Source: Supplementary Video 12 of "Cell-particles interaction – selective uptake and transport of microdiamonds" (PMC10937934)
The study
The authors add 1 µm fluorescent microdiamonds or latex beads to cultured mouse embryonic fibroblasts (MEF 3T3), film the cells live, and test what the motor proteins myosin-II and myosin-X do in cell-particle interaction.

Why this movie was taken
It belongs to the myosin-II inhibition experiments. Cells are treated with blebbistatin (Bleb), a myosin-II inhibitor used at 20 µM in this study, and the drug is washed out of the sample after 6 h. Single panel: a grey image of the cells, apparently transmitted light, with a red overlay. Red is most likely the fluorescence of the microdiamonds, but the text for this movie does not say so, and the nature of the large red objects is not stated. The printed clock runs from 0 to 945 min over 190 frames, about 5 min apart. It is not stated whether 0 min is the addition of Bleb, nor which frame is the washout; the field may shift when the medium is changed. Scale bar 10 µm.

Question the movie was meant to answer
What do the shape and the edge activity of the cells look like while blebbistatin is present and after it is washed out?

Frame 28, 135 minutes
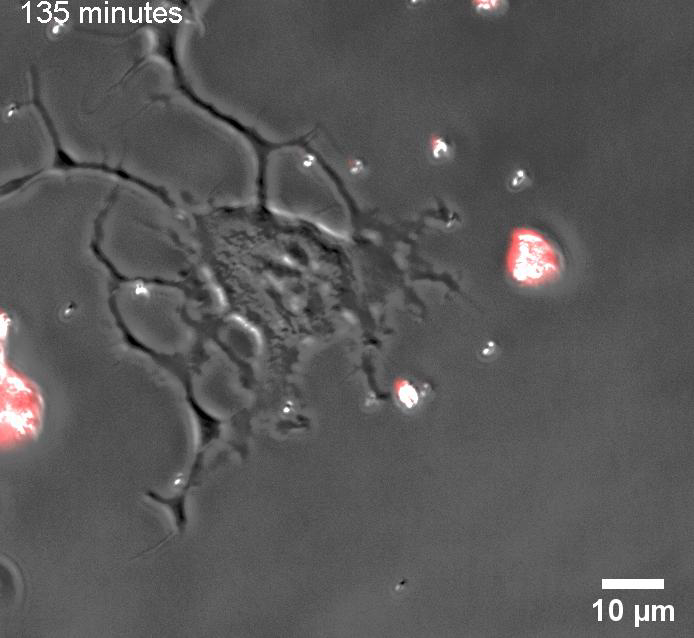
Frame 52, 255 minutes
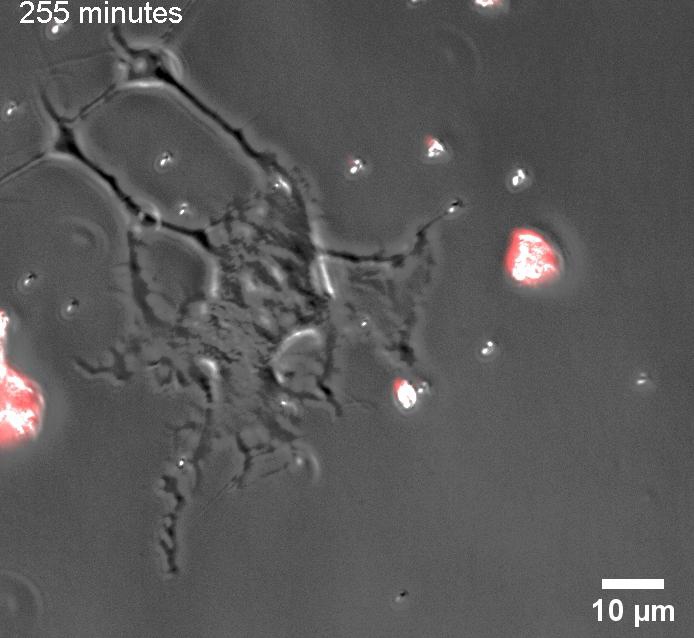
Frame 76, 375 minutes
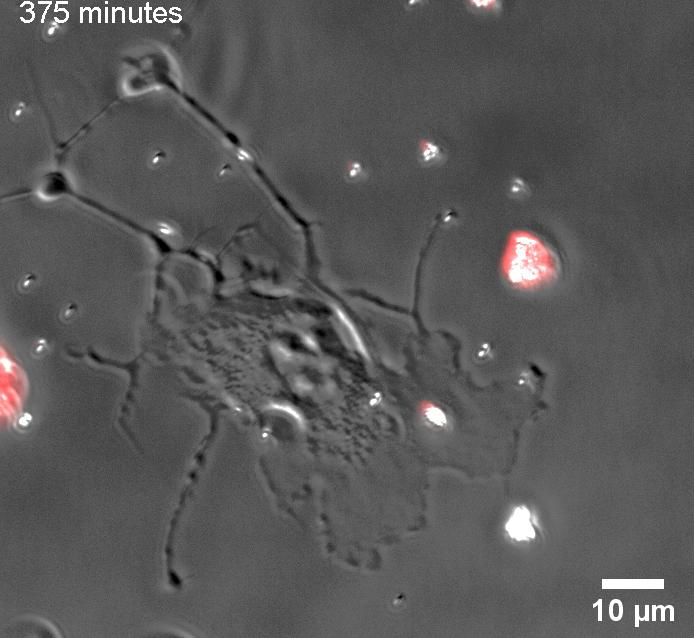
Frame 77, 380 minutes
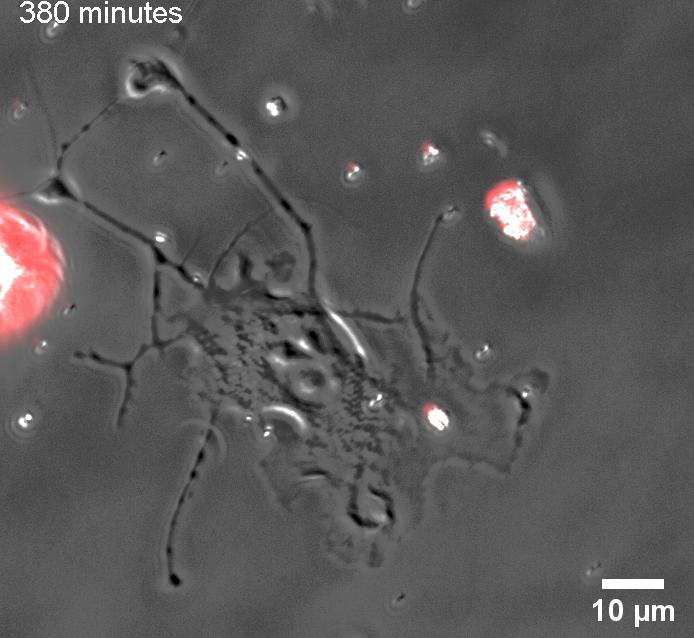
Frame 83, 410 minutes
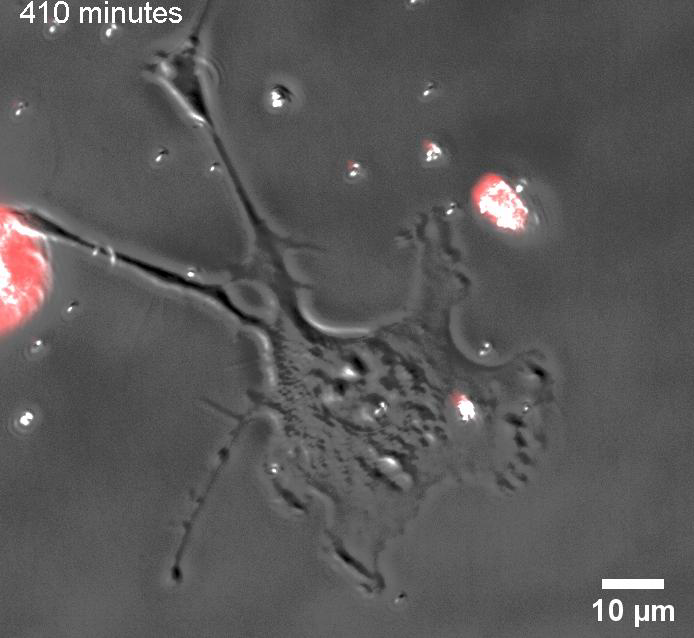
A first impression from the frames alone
Particles move inward while tails fail to retract. During the probable drug period one particle travels about 13 µm along a process that is itself lengthening, another rides a loop strand about 12 µm, and a labelled clump is drawn about 3 µm bodyward. Inward transport therefore seems to persist while bulk retraction fails. Polymerisation-driven flow is likely from earlier bead work. Residual myosin-II, membrane flow or another motor such as myosin-X remain possible.

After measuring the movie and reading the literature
One of seven particles made lasting inward progress
With the contractile motor myosin-II blocked, one of seven particles touching a cell moved in along a lengthening tail with a backward spell, while the others went sideways, outward, in and back, or nowhere, and the paper already shows such inward transport.

A cell without myosin-II contractility cannot easily haul in its tails, and the first reader proposed that particles still move inward along them. The tests that would name a driver, actin flow, a myosin-II readout or myosin-X loss, cannot be run on this movie. The one that could be run, counting directions, went against the general claim: of seven particles followed on the cell, one made lasting inward progress, one came in and was carried back, three came no nearer, and two moved outward.

The timing is sound. Supplementary Fig. 8 shows this very cell, washed at 360 min, so 175-285 min is in drug. Nearby free particles hardly move.

The lower-tail particle moved 14.5 µm in 50 min while the tip advanced about 7 µm, then backed out 6 µm as a sheet spread at the tail base, a net 10.4 µm by frame 58. It, or a neighbour, reached the tail base by frame 69. The loop particle moved 11 µm but stayed 23-24 µm from the nucleus. The clump was pulled 3.5 µm and then carried back past its start. Two particles the first reader did not list moved about 8 µm outward, one along an upper process and one with the right lamella. Nucleus and tip were placed by eye.

What is seen is movement in several directions beside sheets, loops and lamella that are changing shape. That these carry the particles is my inference. Polymerisation-driven flow remains possible: beads on Swiss 3T3 lamellipodia barely slow in blebbistatin, but they are several times faster, and virus particles on HeLa protrusions stop in it. Myosin-X is seen in tail vesicles in fixed cells, which does not show that it drives them. The lower tail is also a poor sign of myosin-II loss, since it is still in place two hours after washing.

The sound part is in print. Fig. 3b reports microdiamonds moving into a Bleb-treated cell along a tail of fixed length. In the matching Video 6 I measured one swelling moving about 30 µm in 140 min with a still tip: a case against my reading being the whole story, because it is steadily inward. The Supplementary Note adds that some vesicles never arrive. An untreated cell also carries a diamond inward.

What is left as new is that movement can reverse or run outward, in one cell, sampled every 5 min. Interest is low.

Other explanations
1. Polymerisation-driven actin flow, 0.2. For: bead speed on Swiss 3T3 fell only about 11%, not significantly, in 50 µM blebbistatin (PMC5299216). Against: 68 nm/s there (about 4 µm/min) against at most 0.8 µm/min here, though 5 min sampling may hide pauses; A reverses; U and R go outward. Untested: no actin label.
2. Myosin-X or microtubule motors, 0.15. For: Fig. 4e-h and Supplementary Fig. 10 show myosin-X in tail vesicles with particles, and Supplementary Fig. 7 shows microtubules in Bleb tails. Against: fixed-cell localisation only. Untested here.
3. Residual myosin-II, below 0.05. For: no inhibition readout. Against: strong dendritic shape under drug and change of shape after washing.
4. Drift or free diffusion, below 0.02 for the 3-14 µm moves: free particles stay within about 1 µm.
'Tails fail to retract' as a myosin-II sign: against. This tail's tip is still near (178,570) at frame 97, about 2 h after washing, while upper processes retracted or detached.

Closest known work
Nearest: PMC10937934, the source (opened in passages): inward transport on a non-retracting Bleb tail. Left as new: reversal and outward movement, and a tail that lengthens, in one cell.
PMC5299216 (opened in passages): beads on Swiss 3T3 lamellipodia keep moving rearward in blebbistatin; lamellipodium, and faster.
PMC2518865 (opened in passages): virus particles on HeLa protrusions (2.2 µm/min) stop almost at once in 30 µM blebbistatin and seldom move outward; the opposite outcome on thin protrusions.
PMC6334941 (opened in passages): theory of solid bodies moving in membrane tubes; no myosin-II.
PMC11706780 (search opening only): myosin-II inhibition among treatments altering axon pearling.

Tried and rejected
Nearest-maximum tracks of A after frame 37, B and C (identity swaps). Whole-region phase correlation for drift (weak peaks). Automatic linking of all peaks: kept for free particles only, because on-cell tracks mix with cell texture. Rejected: C as inward (distance to nucleus unchanged), D as lasting pull (reversed), general inward transport (1 of 7), the lower tail's persistence as proof of myosin-II loss (persists after washing). My earlier draft omitted U and R, which speak against the reading. Three further literature searches gave no closer match.

